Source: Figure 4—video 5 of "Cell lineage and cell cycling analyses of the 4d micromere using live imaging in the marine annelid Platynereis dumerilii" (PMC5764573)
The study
The authors live-image embryos by confocal microscopy and manually trace, cell by cell, the descendants of the 4d micromere, using nuclear, membrane and cell cycle reporters.

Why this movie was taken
It is one of a set that each highlight one daughter of the left mesoblast (ML); 4ml is the small daughter from ML's fourth division. The embryo (Sample A, otherwise untreated) was injected at the four-cell stage, in the D quadrant only, with mRNAs for HistoneH2A-mCherry (nuclei), mVenus-Cdt1(aa1-147) (cell cycle reporter) and EGFP-caax (membranes); uninjected parts stay dark. Fluorescence is shown in grey; which channels are included here is not stated. Spots are traced nuclei: blue/cyan, ML lineage; yellow, 4ml sub-lineage; orange, some right mesoblast (MR) cells; pink, putative primordial germ cells. Single panel, lateral view; the paper's other lateral views of this dataset have posterior right, dorsal up. Imaging began about 8 h after fertilization, every 10 min or so, above 18°C; the stack covers only 60–70 µm of depth. Printed clock: elapsed time. Scale bar 20 µm.

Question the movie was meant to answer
Where do the descendants of 4ml go, and how much do they divide, relative to the rest of the ML lineage?

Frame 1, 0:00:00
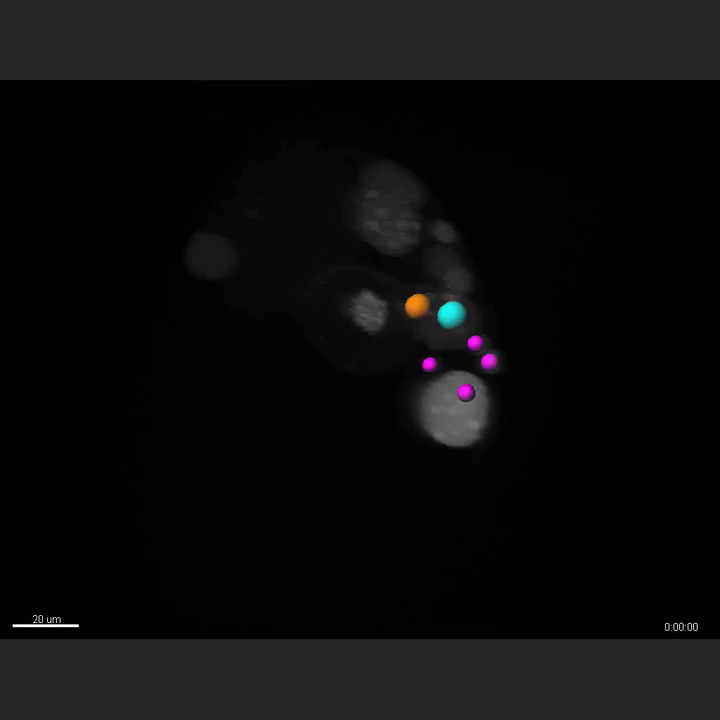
This is the D quadrant of a spiralian embryo, where micromere 4d founds the trunk mesoderm. In Platynereis, 4d is known to split into a left and a right mesoblast, ML and MR. Each first buds off two very small cells, the putative primordial germ cells (at about 6.5 and 7.5 h after fertilization in earlier work, PMC3348064), then keeps dividing asymmetrically like a stem cell: the large cell renews itself while successive small daughters are set aside, and birth order is thought to bear on fate. The traces will test what the fourth ML daughter, 4ml, contributes, by where its descendants go and how often they divide.

At this point the germ-cell divisions are already finished on both sides, since four putative germ cells are traced beside one ML and one MR nucleus. No 4ml spot exists yet, and ML has no other traced daughters, so ML is probably between its second and third divisions. ML and MR look adjacent only because this side view projects left onto right: in a posterior view of the same embryo they lie about 44 µm apart, each with its own pair of germ cells, so the left-right split of the mesoderm is already established.

The untraced nuclei are other injected D-quadrant descendants. The very large, bright nucleus next to the germ cells, about 20 µm across, probably belongs to the yolky macromere 4D, with one germ cell overlapping it in projection. The coarse-textured nucleus nearby may be condensing its chromatin for mitosis.

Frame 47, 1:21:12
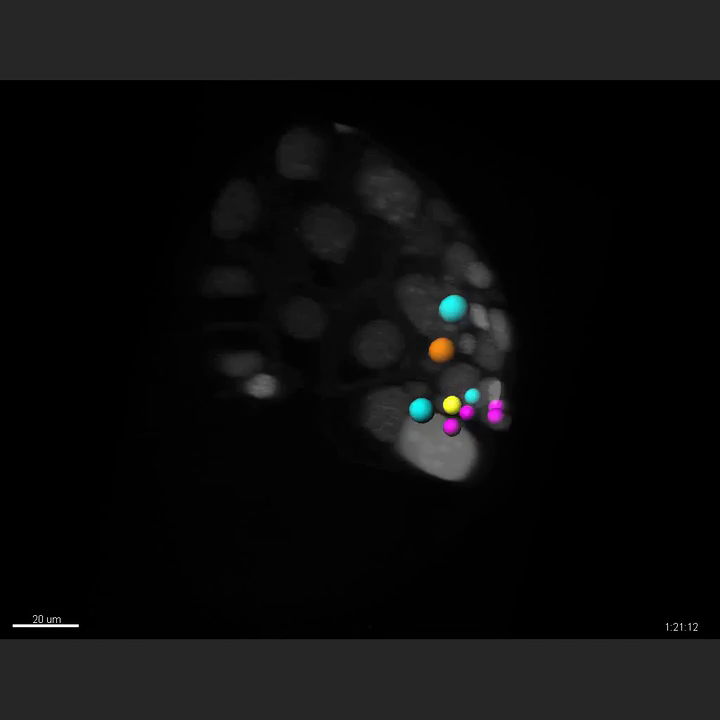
ML has worked through three more stem-cell-like divisions, each time keeping the largest nucleus and leaving a daughter on the side facing the germ cells. 3ml was present by 0:12:38, confirming that ML began between its second and third divisions. 4ml appeared between 0:37:54 and 0:52:20, and 5ml after 1:06:46, which puts the cycle at very roughly half an hour. The divisions are already becoming less unequal: the traced spots of 3ml and 4ml are about 5 µm across, that of 5ml nearly 7 µm. The daughters are strung between the germ cells and the flank of the presumed 4D nucleus, while ML lies more dorsally. In a posterior view of the same embryo, 3ml sits at the midline between the left and right germ cells, with 4ml and then 5ml further left; oriented, off-centre spindles probably place them there, with neighbours then shifting them. The two germ-cell pairs are drawing together in that view, their total spread falling from about 49 to 32 µm. 4ml has not divided yet, so any slowing of its cycle cannot be judged.

The coarse-textured nucleus was indeed in mitosis: by 0:12:38 it had given one large and one small, compact nucleus, so unequal division is not unique to the mesoblasts. The large one was condensing again by 0:41:30. Small nuclei have meanwhile accumulated along the posterior surface, while the presumed 4D nucleus remains single.

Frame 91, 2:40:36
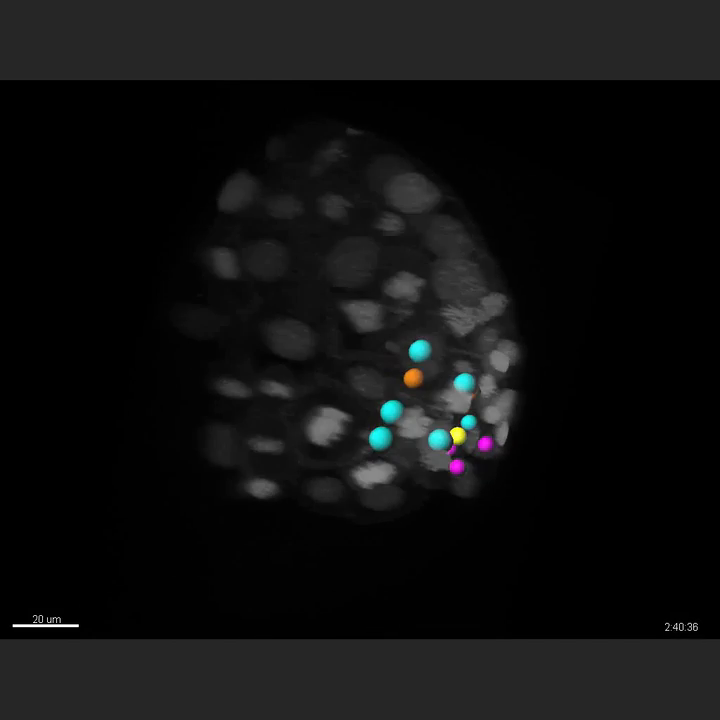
ML's divisions are losing their lopsidedness. It budded one more daughter, 6ml, between 1:46:26 and 2:00:54. Then, between 2:11:44 and 2:26:10, the large ML spot was replaced by two spots of similar size, the daughter 7ml and the remaining ML cell, with 7ml if anything the larger. Each daughter has taken a growing share of the mother, from spots about 5 µm across for 3ml and 4ml to about 7 µm for 5ml, 6ml and 7ml, so ML seems to be exhausting its size advantage rather than switching mode abruptly. MR seems to match it: its spot shrank, and a second is partly hidden.

4ml has stayed single for roughly two hours, while ML has divided three more times, and it still sits beside the undivided germ cells with 3ml. 6ml apparently divided after 2:29:47, within about 50 minutes of its birth, whereas the older 5ml, 4ml and 3ml have not divided at all. Cycle lengthening therefore differs by daughter and is greater in the earlier-born; birth order, inherited volume or inherited determinants could set it.

The presumed 4D nucleus lost its bright outline by 2:00:54, leaving coarse chromatin in hazy cytoplasm, probably because nuclear envelope breakdown released its reporter at mitosis. Many untraced neighbours are also condensing chromosomes or dividing.

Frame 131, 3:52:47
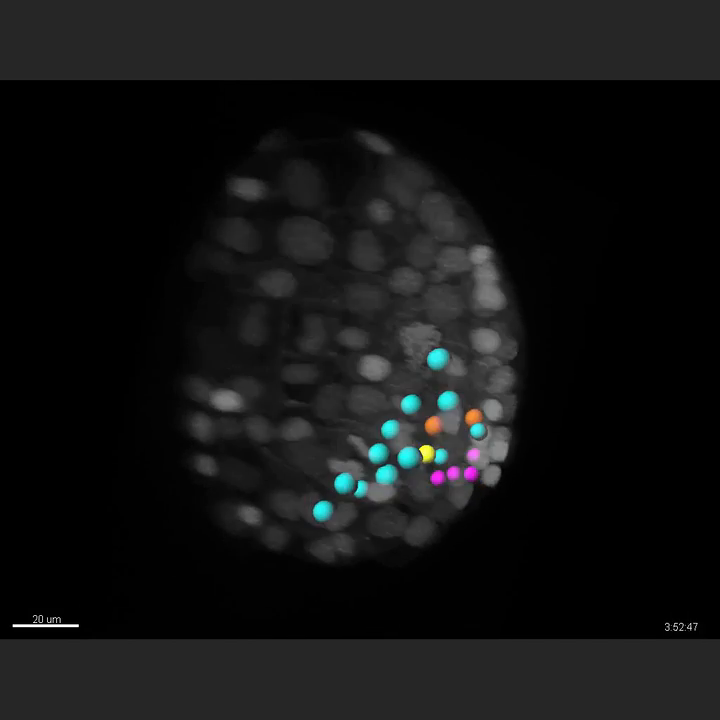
The left mesoblast lineage is now amplifying and stretching into what looks like an early mesodermal band. Traced ML cells other than 4ml rise from six to twelve in a little over an hour, the last two appearing after 3:38:21. The leading cells advance steadily anteroventrally, the foremost by roughly 25–30 µm in projection, so the chain now runs from near the germ cells into the ventral side. Active migration, oriented divisions or carriage by spreading neighbours could each drive this.

ML itself divides again between 3:02:16 and 3:13:05, and the size relation has reversed: the cell that continues ML, 8ML, is now the small product, with a spot only about 5 µm across, left against the posterior surface just dorsal to the germ cells. 7ml divides in the same interval, about 50 minutes after birth. 5ml makes its first division by 3:02:16, nearly two hours after birth and unequally, its smaller daughter ending about 15 µm anteroventrally beside the leading cells.

4ml is still a single cell, about three hours after birth. It shifts only about 10 µm and keeps its place at the rear beside 3ml. The four germ cells have not divided either, though dividing neighbours show that conditions allow mitosis; in a posterior view they gather at the midline, their spread falling from about 31 to 17 µm. 4ml's pause is therefore probably lineage-specific, although these frames cannot distinguish arrest from a very long cycle.

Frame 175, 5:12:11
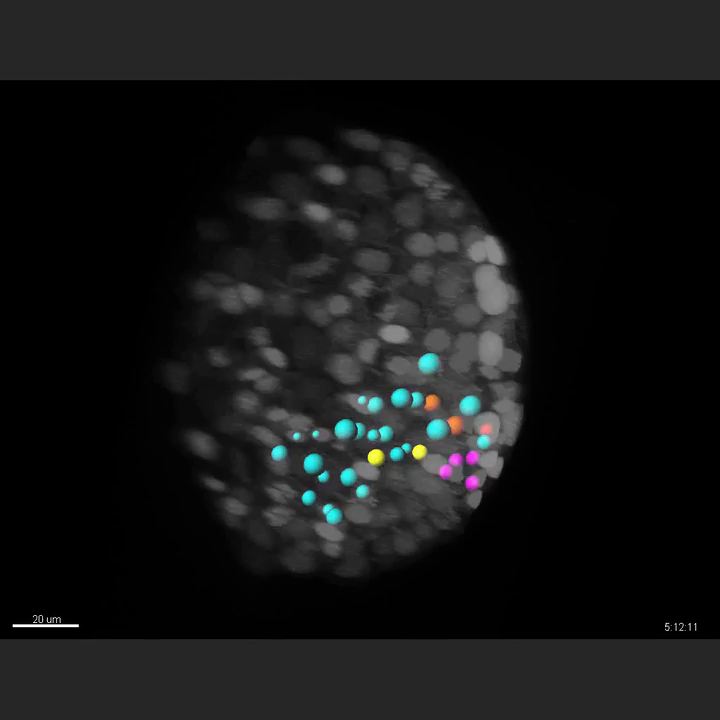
4ml had paused, not stopped: it divides between 4:18:03 and 4:32:29, roughly three and a half to four hours after birth, against about half an hour for the parental ML cycle. That favours a very long cycle over permanent arrest. The two daughters start with spots of the same size; the anterior one enlarges first, and the posterior one has nearly caught up by 5:12:11, so the division looks equal, with the sisters' nuclei regrowing at different rates. The anterior daughter then moves about 15 µm from 4ml's former position, while its sister stays nearer the germ cells. 3ml divides in the same interval, after at least four hours, whereas 5ml waited under two hours and 6ml and 7ml less than one, so the delay is longest in the earliest-born, smallest daughters.

The other traced ML cells double from twelve to about twenty-four, several with very small nuclei, so unequal divisions probably continue. They now form a broader field, and its front advances mainly anteriorly, where before it moved anteroventrally. Proliferation and rearrangement could both widen it, although embryo rotation might contribute to the turn.

The four germ cells remain undivided and posterior, so mesodermal 4ml now clearly diverges from them.

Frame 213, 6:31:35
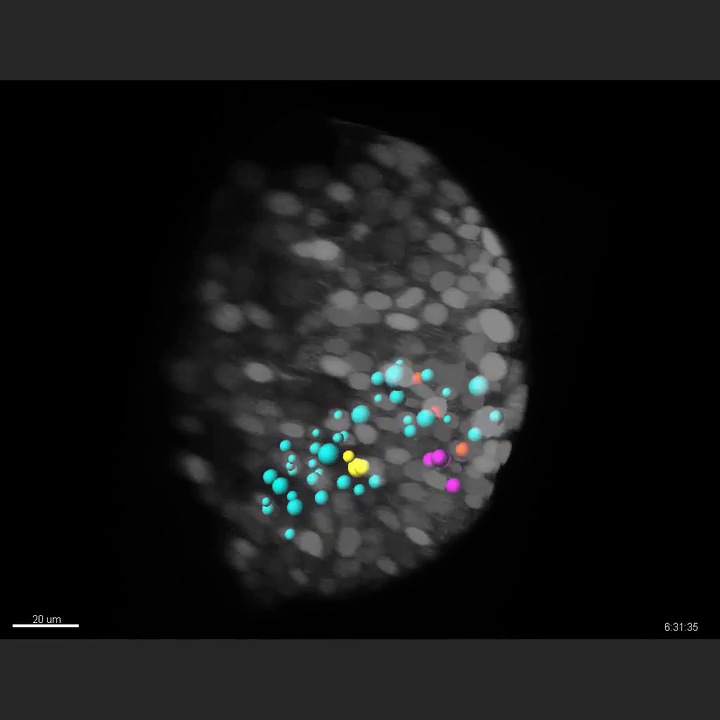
The 4ml family is catching up with the band it was left behind. Its anterior daughter divides between 6:06:19 and 6:20:46, giving two small nuclei and three 4ml descendants. This second cycle took only about 1.6 to 2 hours, roughly half 4ml's first, so the long delay probably belonged to the newborn 4ml cell and was not simply passed on.

The undivided posterior daughter moves about 18 µm anteriorly, half of that in the same quarter hour, and closes up on its relatives. The germ cells shift only about 6 µm, so whole-embryo drift cannot explain it; migration or intercalation is likelier.

The other traced ML cells rise from about twenty-four to about forty, mostly as small nuclei anteroventrally, while a few large nuclei persist along the chain among smaller ones, consistent with continued unequal divisions. The front has hardly advanced since 5:23:01, so new cells now mainly fill the oblique band. The germ cells still show no division.

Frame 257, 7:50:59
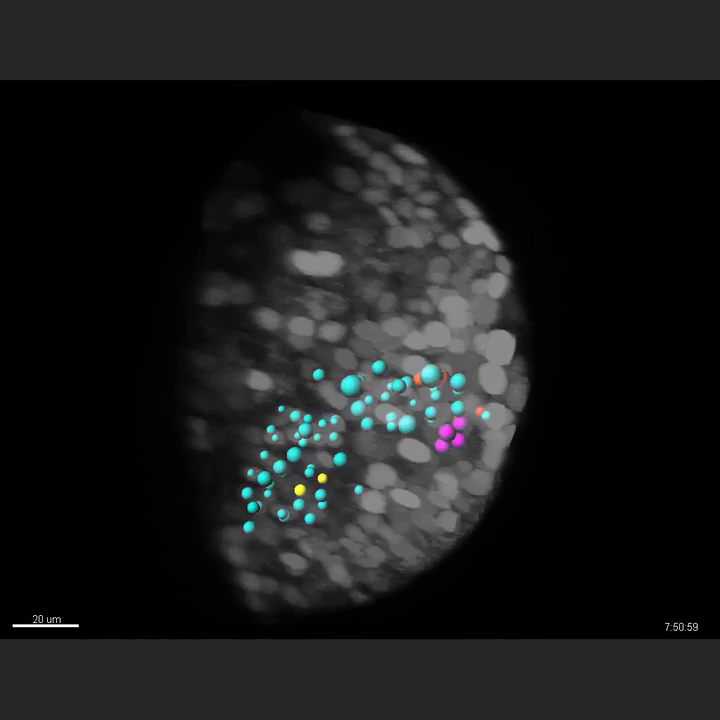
The 4ml family is now dispersing into the anterior part of the left mesodermal band. Its cells stay bunched until about 7:11:17, then separate by 7:22:07, and a fourth descendant is distinct by 7:36:33. Another division has therefore probably occurred, though overlap hides which cell divided. The relatives now intermingle with other ML cells, including those from 5ml, so they do not form a closed clonal patch. Only two remain marked at 7:50:59; the missing traces could be hidden or discontinued, so they are not evidence of cell death.

The rest of ML rises from about forty to roughly fifty-five visible cells. The once continuous band narrows in the middle, then resolves into an anteroventral group of mostly small nuclei and a posterodorsal group that keeps most of the large ones. The gap follows descent: sibling traces of this embryo put the families of 3ml, 4ml and 5ml in the anteroventral group, that of the later-born 7ml in the anterior part of the posterodorsal group, and the two 8ML cells at its rear beside the germ cells. Birth order is thus being laid out along the band, earliest daughters foremost, a likely basis for regionalisation, although a change in embryo orientation could exaggerate the gap itself. The four germ cells remain undivided, beside the posterior group.

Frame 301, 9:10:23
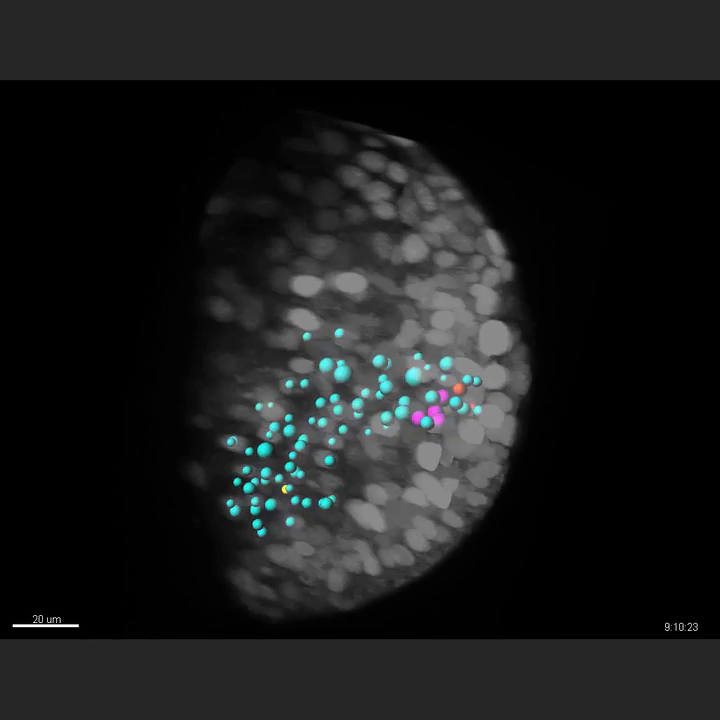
The left mesoderm is becoming one longer, more finely divided sheet. ML cells rise from about fifty-five to roughly seventy-five visible. By 8:16:15, small nuclei again bridge the anteroventral and posterodorsal groups, so the physical gap closes. The clones do not mix across it, however: in sibling traces of this embryo, 7ml descendants supply most of the bridging cells and stay posterodorsal to the families of the earlier daughters, so the boundary of descent outlasts the gap. Few large nuclei remain. One large nucleus of the posterodorsal group gives way to two similar ones after 8:55:57, perhaps another near-equal division. The dorsalmost ML cell advances about 12 µm and probably divides, widening the band dorsally.

The 4ml relatives stay in the ventral part of the anterior group. Four can again be told apart between 8:23:28 and 8:27:05, so the earlier drop to two was overlap, not loss. Only two or three show for most of the next half hour, and one partly covered spot at 9:10:23; no fifth cell is seen, while the rest of ML keeps dividing.

The four undivided germ cells shift roughly 9 µm anterodorsally while nearby posterior surface nuclei move less. ML nuclei overlap and flank them in projection; from behind, they lie at the midline, between the hind end of the left mesoderm and the MR cells, rather than buried within the left band.

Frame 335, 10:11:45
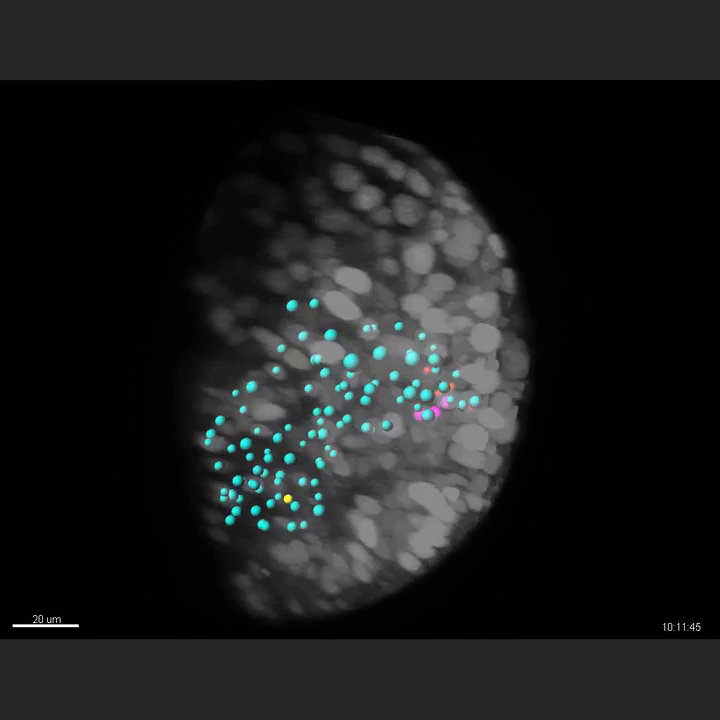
The left mesoderm is broadening more than it is lengthening as its large precursors are used up. Visible ML cells rise from about seventy-five to roughly ninety. One of two large posterodorsal nuclei gives way to smaller ones between 9:28:26 and 9:39:16, and the large anterior nucleus does so by 9:50:05; the other large posterodorsal nucleus, in the 7ml family, is joined by one of similar size by 10:00:55, probably through a near-equal division. The anterior edge advances about 7 µm, mainly around 9:30–9:50, and the dorsalmost cells, 7ml descendants in sibling traces of this embryo, climb about 10 µm, while the ventral edge holds. Directed spreading is likelier than whole-embryo drift.

The 4ml relatives do not join this expansion. Two stay close together from 9:21:13 to 10:00:55, shift only about 3 µm, then one disappears from view, hidden or no longer traced. No further 4ml division is evident, but with fewer spots visible than the four seen earlier, the traces are too incomplete to say that their cycle has lengthened again.

The putative germ cells loosen from a cluster into a short row, with at most four distinguishable and no sign of division. Visible MR cells beside them increase from two to about four, suggesting that the right mesoderm is also proliferating.

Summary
Micromere 4d founds the trunk mesoderm through two mesoblasts, ML and MR, that divide unequally like stem cells. Four putative germ cells, two on each side, already exist at 0:00:00. By about 2:00, ML has set aside 3ml, 4ml, 5ml and 6ml, roughly every 30–40 minutes, each later daughter taking a larger share. At 2:11:44–2:26:10 it divides nearly equally, giving 7ml, and at 3:02:16–3:13:05 it divides once more, leaving a small cell, 8ML, that stays posterior beside the germ cells. The daughters' families form a band stretching anteroventrally, some dividing unequally again (5ml at about 3:02). Visible ML cells other than 4ml's family rise from six (2:40:36) to twelve (3:52:47), about twenty-four (5:12:11), fifty-five (7:50:59) and ninety (10:11:45). The band becomes a broad sheet ordered by birth: in sibling traces of this embryo, 3ml, 4ml and 5ml families lie anteroventrally, 7ml's behind them and 8ML at the rear. The germ cells never visibly divide and, seen from behind, gather at the midline between left and right mesoderm.

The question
The movie answers partly. For position, the answer is fairly clear: 4ml starts beside the germ cells (2:40:36), and its descendants move about 50 µm anteroventrally in projection. They mix with other early daughters' cells, including 5ml's, in the ventral part of the anterior mesoderm (5:12:11, 7:50:59, 10:11:45). For division, 4ml contributes little: it divides first at 4:18:03–4:32:29, its anterior daughter at 6:06:19–6:20:46, and four cells are distinct by 7:36:33 and again at 8:27:05. At most four descendants are seen, against about twenty from 5ml and roughly ninety other ML cells in all at the end. The final number is uncertain, because overlap or discontinued traces leave one visible spot at 10:11:45. Final tissue and depth are not shown.

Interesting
1. *A division delay graded by birth order.* First divisions come at least four hours after birth in 3ml, three and a half to four in 4ml, nearly two in 5ml and under one in 6ml and 7ml, while traced nuclear size at birth rises from about 5 to 7 µm. 4ml's anterior daughter divides after only 1.6–2 hours. Birth order, volume or inherited factors could set the delay. I am confident of the delay in this embryo, not the cause. Test: quantify the Cdt1 reporter and cell volume across embryos, and alter ML's division asymmetry.

2. *Late catch-up by 4ml's posterior daughter.* It moves about 18 µm anteriorly by 6:31:35 while the germ cells shift about 6 µm, suggesting migration or intercalation. Confidence is moderate, from one projection. Test: track it in three dimensions against neighbours, image protrusions, and inhibit actomyosin.

3. *Germ cells quiescent while they converge.* No division appears for ten hours, in line with earlier EdU labelling that found germ-cell DNA synthesis only at 6–8 h after fertilization (PMC3348064). Their left-right spread falls from about 49 to 17 µm by 3:52:47, so an intrinsic block with active or passive convergence is possible. Quiescence is fairly sure; how they move is a guess. Test: image their protrusions, and ablate adjacent mesoderm.

